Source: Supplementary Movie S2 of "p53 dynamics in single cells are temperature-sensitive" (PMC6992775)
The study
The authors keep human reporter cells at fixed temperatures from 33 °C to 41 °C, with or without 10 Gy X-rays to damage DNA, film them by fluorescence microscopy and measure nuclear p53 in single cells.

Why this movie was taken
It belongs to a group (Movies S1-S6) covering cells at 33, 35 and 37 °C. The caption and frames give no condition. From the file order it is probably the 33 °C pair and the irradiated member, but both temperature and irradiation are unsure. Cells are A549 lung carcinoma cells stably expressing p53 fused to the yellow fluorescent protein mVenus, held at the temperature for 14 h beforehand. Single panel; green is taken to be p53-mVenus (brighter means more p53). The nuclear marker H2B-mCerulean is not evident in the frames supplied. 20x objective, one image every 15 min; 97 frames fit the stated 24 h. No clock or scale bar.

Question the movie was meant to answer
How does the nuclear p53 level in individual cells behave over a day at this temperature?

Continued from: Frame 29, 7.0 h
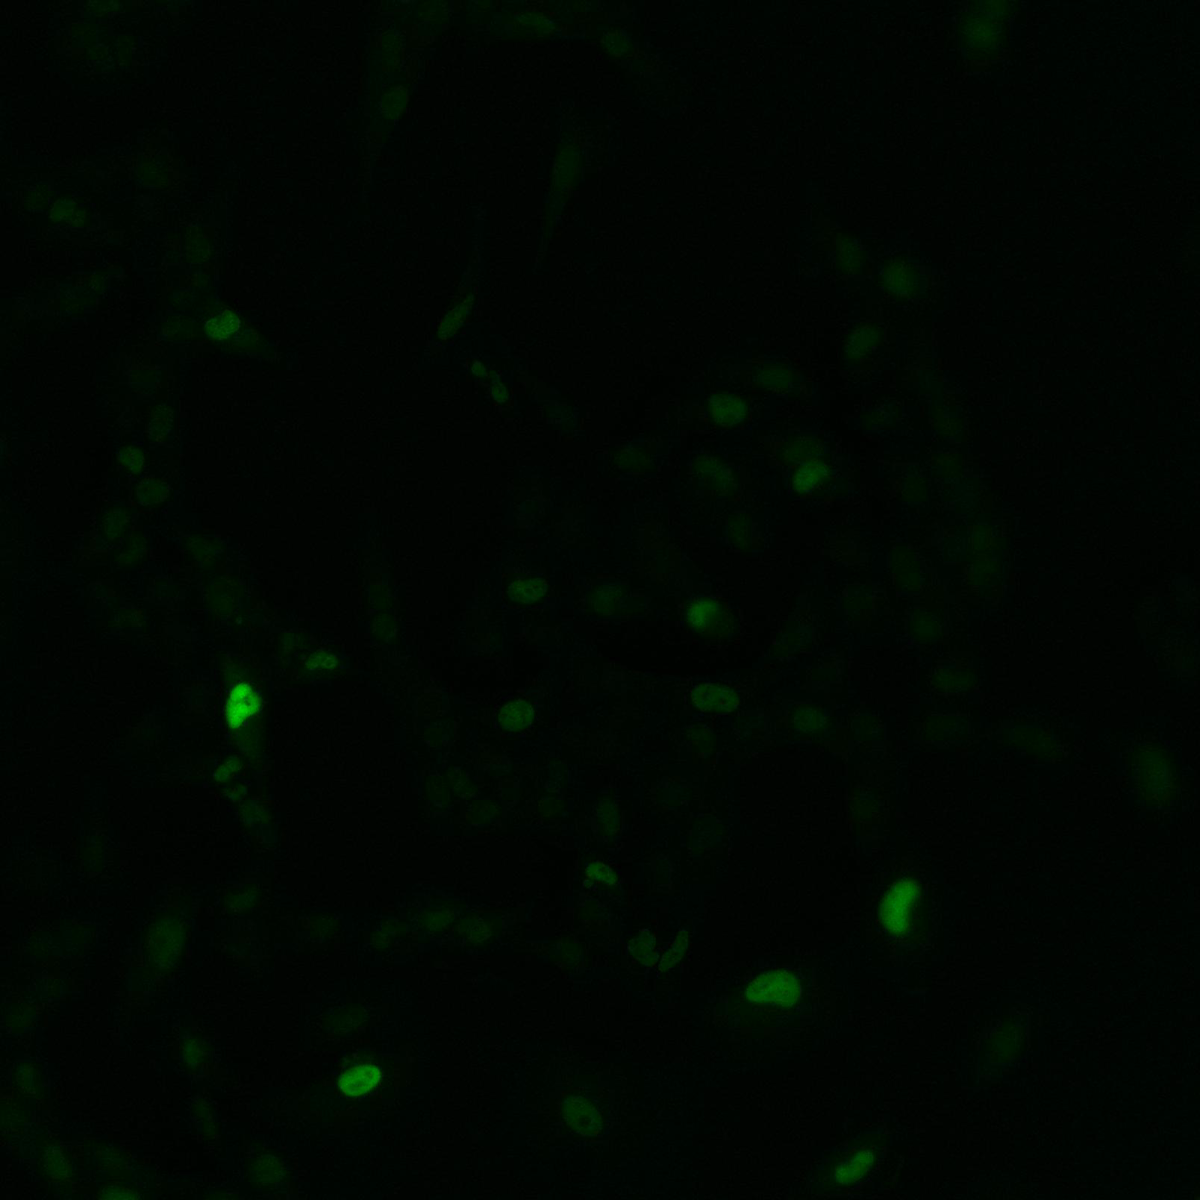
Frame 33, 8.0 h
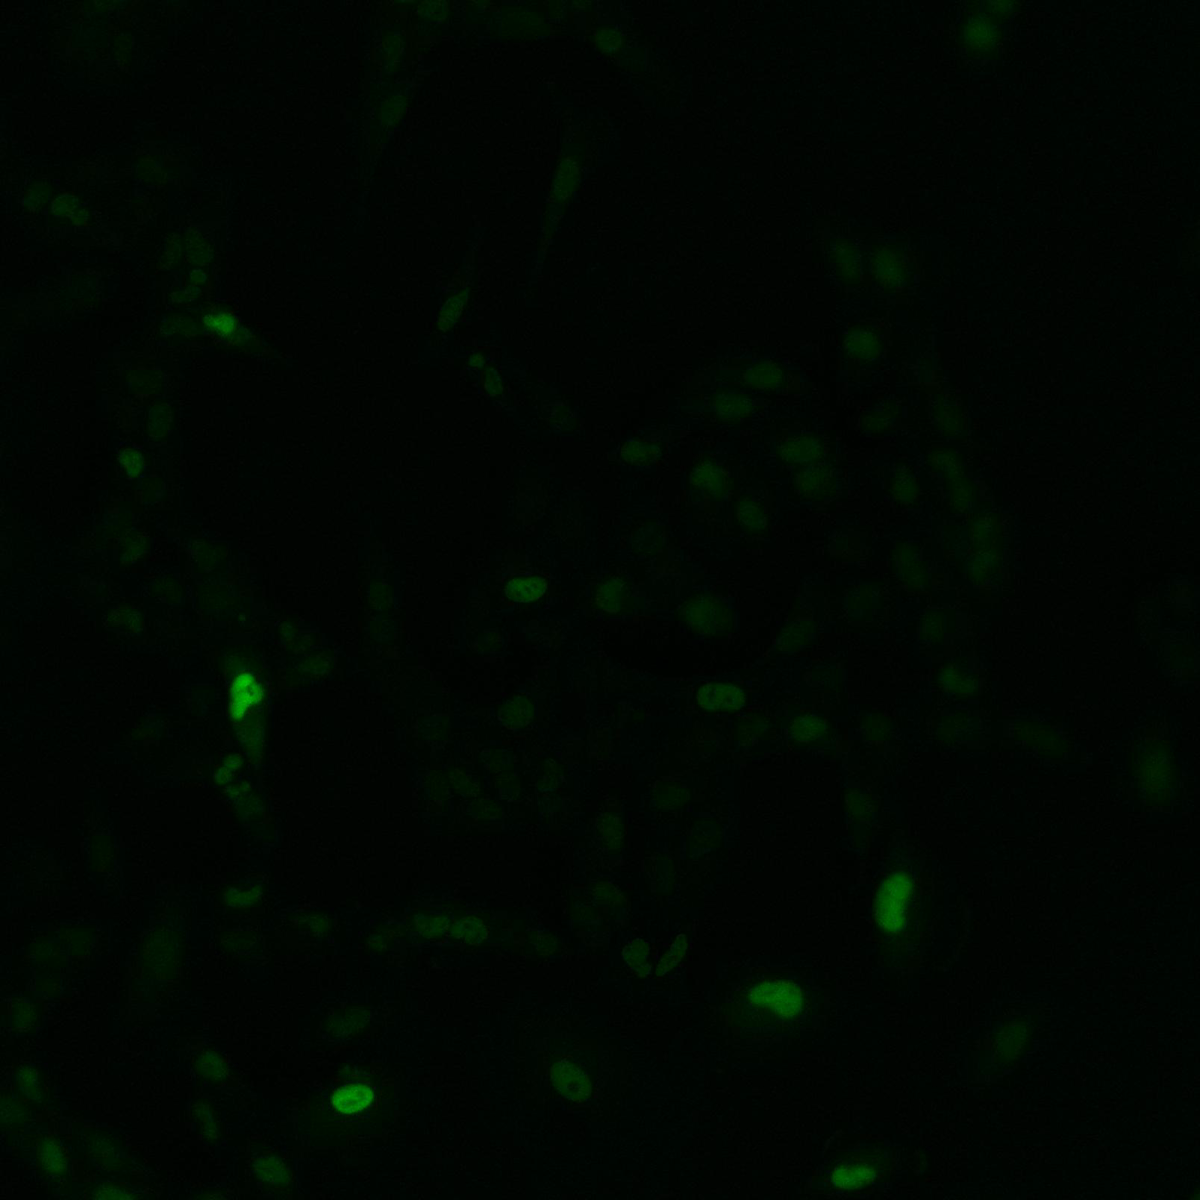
More cells now gain p53 than lose it, so a second, weaker rise is spreading through the population: nearly half of the nuclei brighten clearly between 7.0 and 8.0 h, against about one in eight that dim. Nuclei in the horizontal row along the lower left and some in the right-hand group are among them. They also sharpen, but the light from each nucleus and its surroundings rises as well, so focus alone is unlikely. MDM2 has probably waned while damage signalling persists.

Other cells are only finishing their first fall. The middle cell of the lower central chain steadily loses most of its p53 by about 7.5-7.8 h, another late responder whose feedback is slower rather than absent. The brightest nucleus of the central group also empties, as does a round nucleus farther left that stays in fairly good focus, so real loss is likely. The brightest left-hand cell loses about a fifth of its nuclear p53, and the upper large lower-right cell dims slightly, so their clearance is starting; the oval-nucleus cell at the lower left holds its peak. The brightest left-hand cell also has visible cytoplasmic p53, which would fit unusually strong expression.

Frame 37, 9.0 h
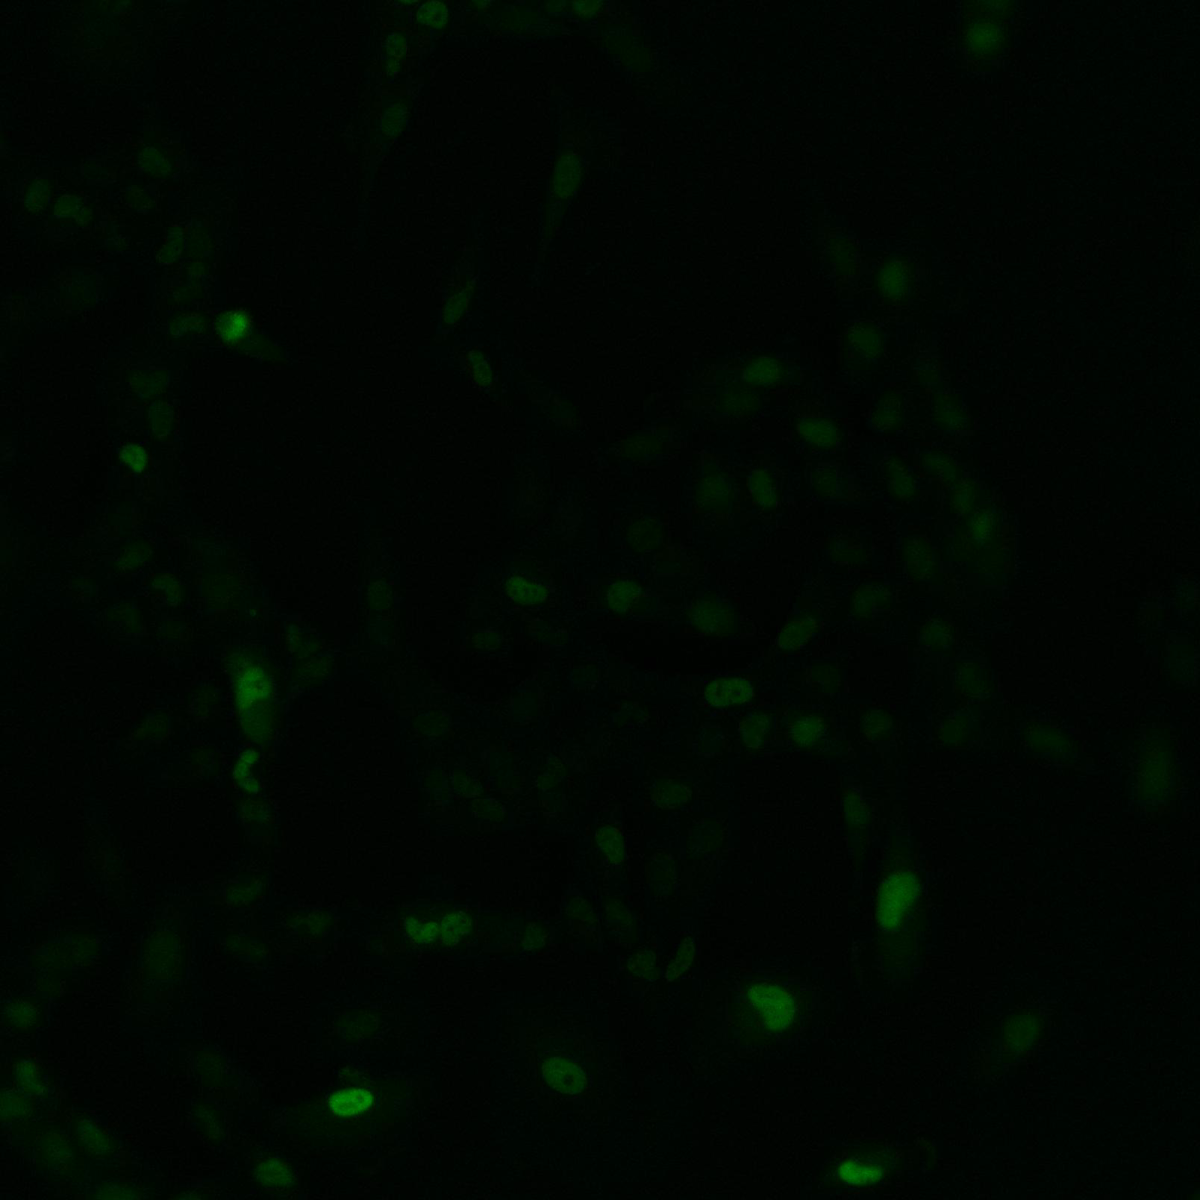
The second, weaker rise of p53 crests across the population at about 8.5 h, roughly five hours after the first peak, so many cells are repeating the cycle loosely together. The paired nuclei of the lower horizontal row show it well: both fill with p53 and stand out sharply at 9.0 h. Scattered nuclei along the lower edge of the central group gain too, while a round nucleus in its lower left part fades almost completely, so the directions remain mixed.

The brightest left-hand cell clears nuclear p53 quickly, mostly after 8.5 h, halving it by 9.0 h while its cytoplasm stays visibly labelled, so nucleus and cytoplasm now differ much less. Its nucleus also softens, but the small lobed nucleus just below stays crisp, so focus alone is unlikely. Late MDM2-driven degradation is the simplest explanation; p53 export could contribute. The upper of the two large lower-right cells has lost about a third since its peak and the lower one dims slightly. The oval-nucleus cell at the lower left still holds high p53, near the top of a rise that has taken some eight hours, so one cell's first pulse overlaps its neighbours' second.

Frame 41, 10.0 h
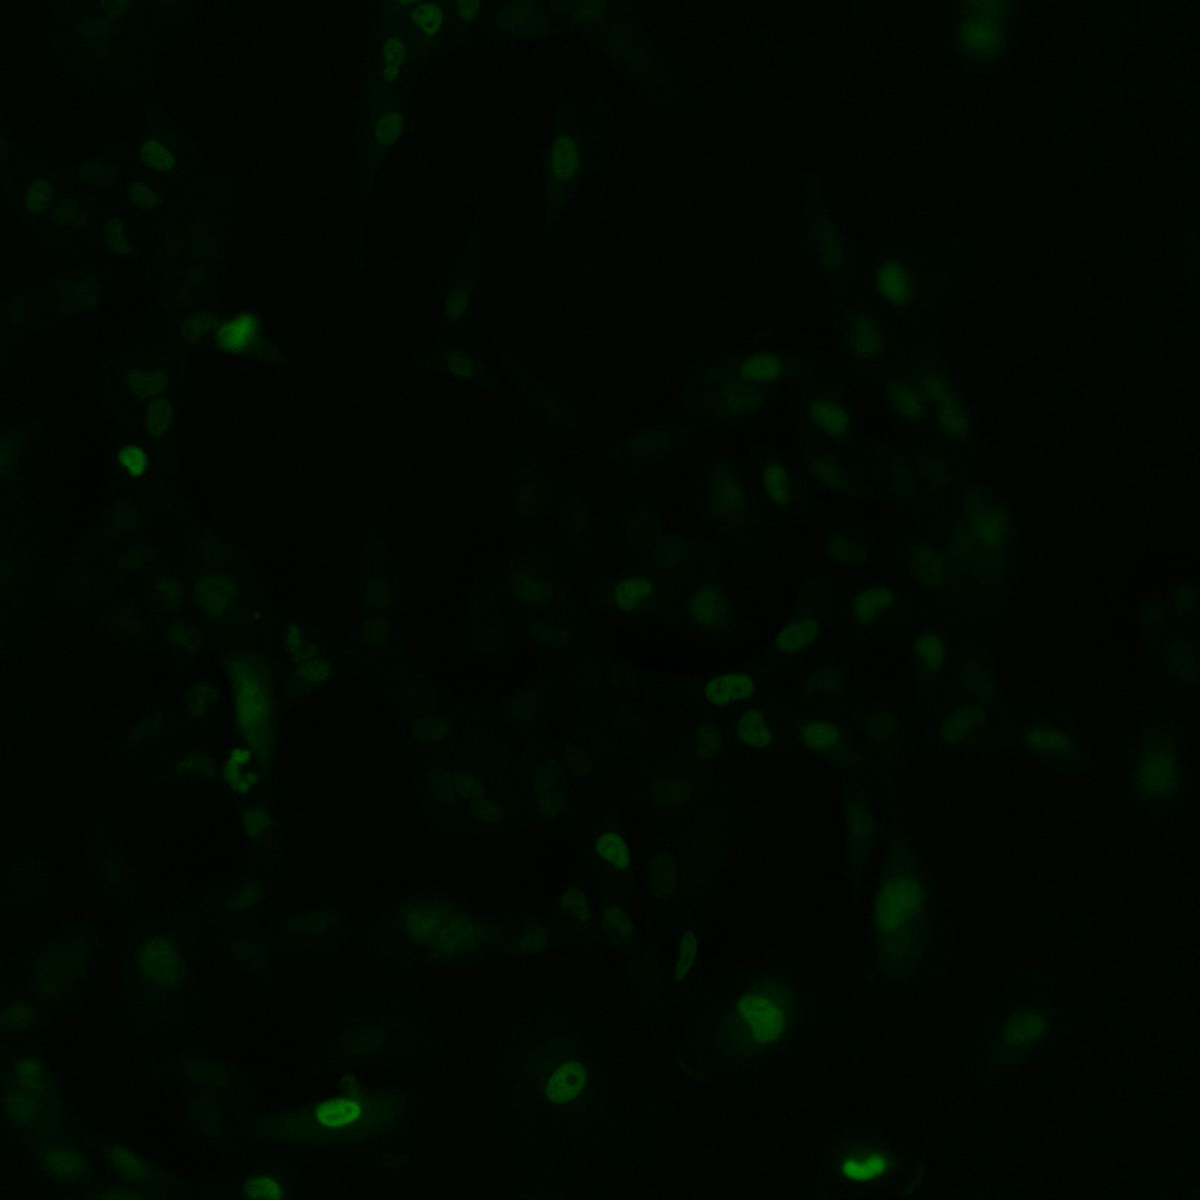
Clearance again exceeds accumulation in the population, so the weak second peak is passing: more cells lose p53 than gain it between 9.0 and 10.0 h. The paired nuclei of the lower row dim after filling. They slide together by about 9.5 h and blur, but each keeps a p53-filled outline beside the other at 10.0 h, so this is probably overlap and softer focus combined with falling p53, not envelope breakdown.

p53 in the brightest left-hand cell's nucleus falls until it barely stands out from its labelled cytoplasm. Both large lower-right nuclei now dim too, the upper one by about half, so they are clearing p53 late, though softening adds to the effect. The oval-nucleus cell at the lower left, whose cytoplasm is now clearly labelled, also starts to lose nuclear p53. A nucleus near the central group's left edge loses most of its p53 by about 9.5 h, while its right-hand neighbour holds.

Others run the opposite way. The top cell of the lower central chain, nearly empty at 7 h, refills to more than double, and the isolated lower cell with the large nucleolus regains its early level. These are clear second accumulations, so the cells remain out of step.

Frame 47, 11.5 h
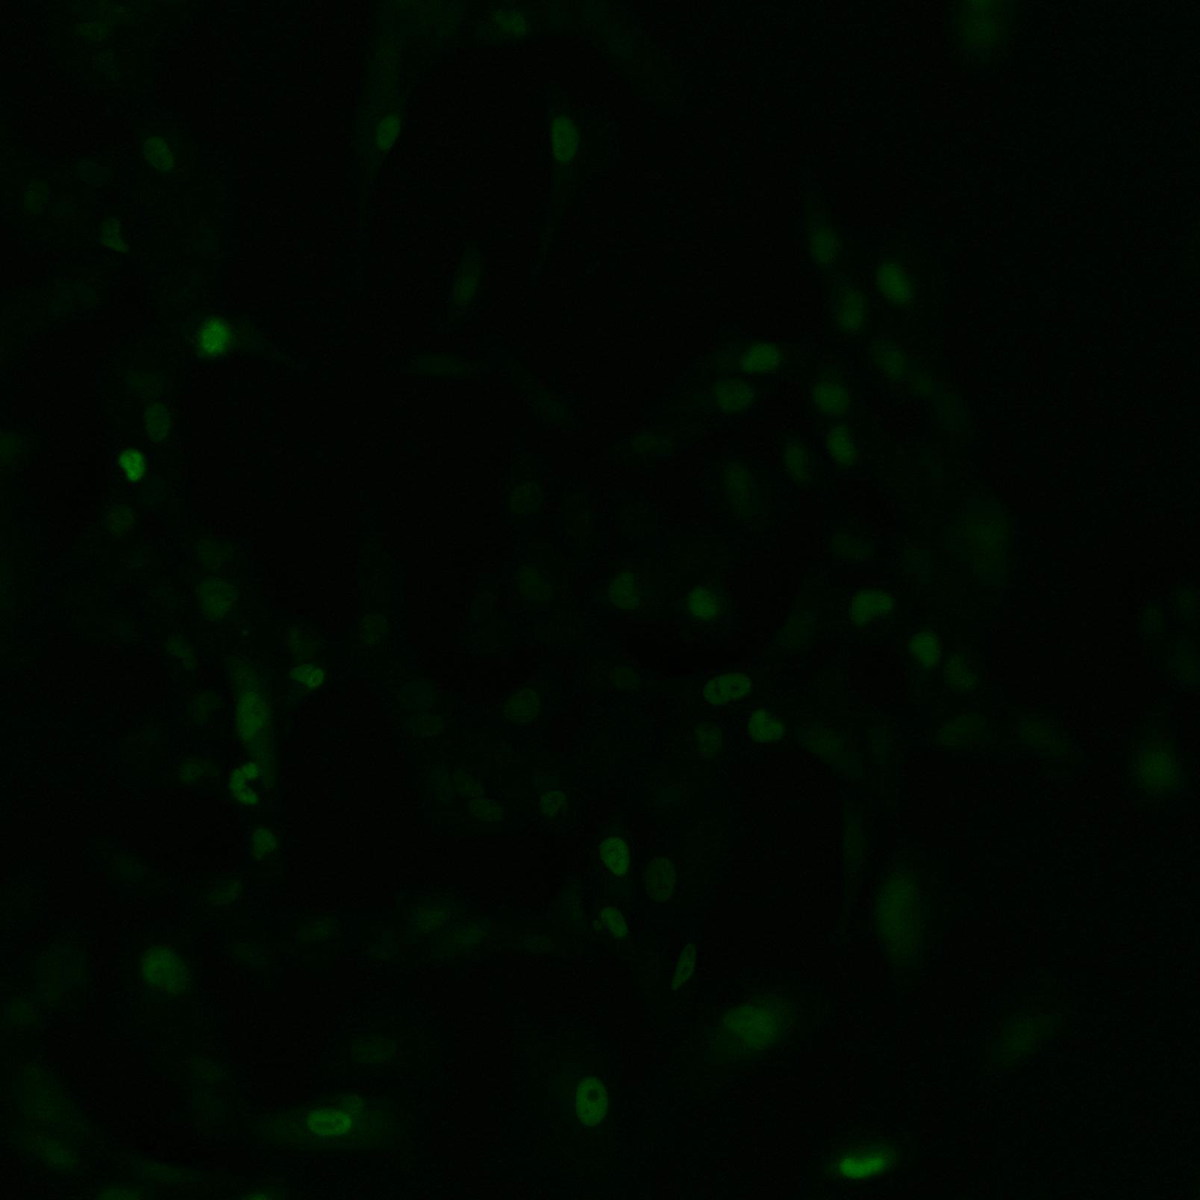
P53 levels remain out of step, with clearance slightly ahead: some cells are still clearing p53 while others rebuild it. An elongated nucleus in the right part of the central group loses nearly all its p53 by about 11.0 h, while the two-lobed nucleus just below and to its left stays distinct, so a local fall in p53 fits better than bleaching. The oval-nucleus cell at the lower left loses nearly half of its nuclear p53; its nuclear outline stays sharp and its cytoplasm labelled, so focus alone is unlikely. Degradation probably exceeds synthesis here, though export could contribute. Both large lower-right nuclei fade further, but also blur.

Second accumulations continue in other cells. The bright lower-left cell at the left end of the lower row, which had dimmed to a faint trace by 8-9 h, refills steadily, and the middle cell of the lower central chain brightens again while the top one stays full. The isolated lower cell with the large nucleolus still holds high p53. The brightest left-hand cell's nucleus, lowest near 10.5 h, stands out again slightly, through renewed accumulation or better focus. The paired nuclei of the lower row stay dim and separate.

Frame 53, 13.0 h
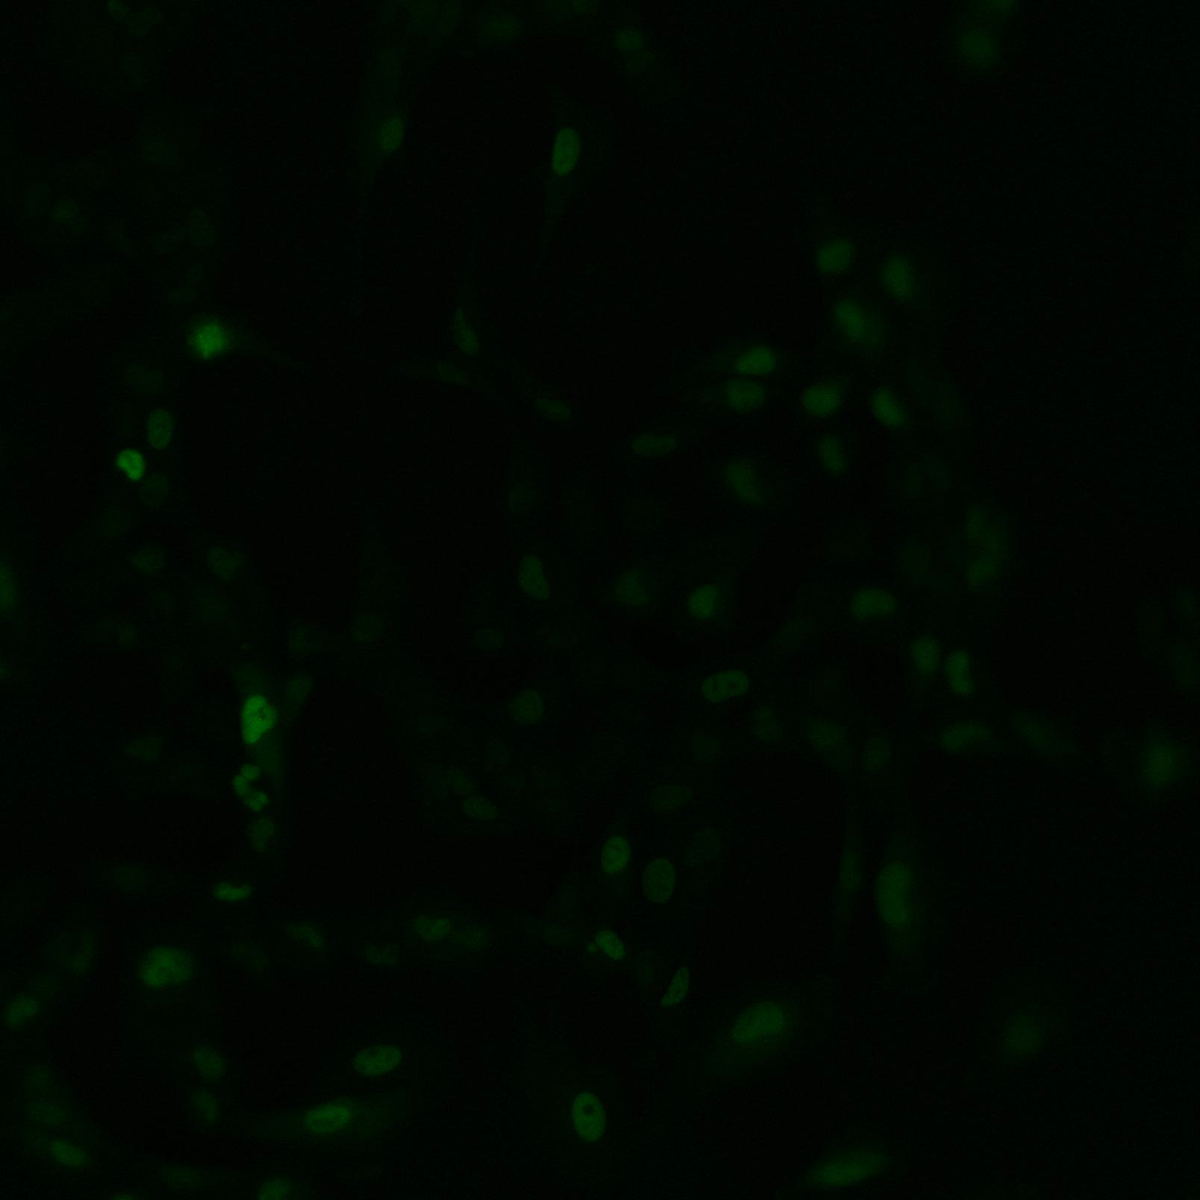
The brightest left-hand cell rebuilds nuclear p53 after its late clearance, so synthesis again exceeds destruction there. Its nucleus roughly doubles between 11.5 and 13.0 h and clearly exceeds its still-labelled cytoplasm, while the lobed nucleus just below remains crisp throughout. This makes renewed accumulation more likely than refocusing. Probably MDM2 has waned while damage signalling persists, although renewed nuclear retention could contribute.

It is not alone: somewhat more cells gain p53 than lose it. The round nucleus in the lower left part of the central group, empty at 9-10 h, is full again by 12.2 h, and a large, previously faint nucleus above the lower-left cell with labelled cytoplasm also fills with p53, mostly by 12.5 h, revealing darker probable nucleoli; sharper focus may add to this gain. In contrast, the small nucleus up and to the right of the brightest left-hand cell fades by about 12.5 h, and a compact nucleus in the lower right of the central group nearly empties. The isolated lower cell dims only slightly. Accumulation is therefore widespread but loosely timed, as expected when each cell's feedback loop runs at its own pace.

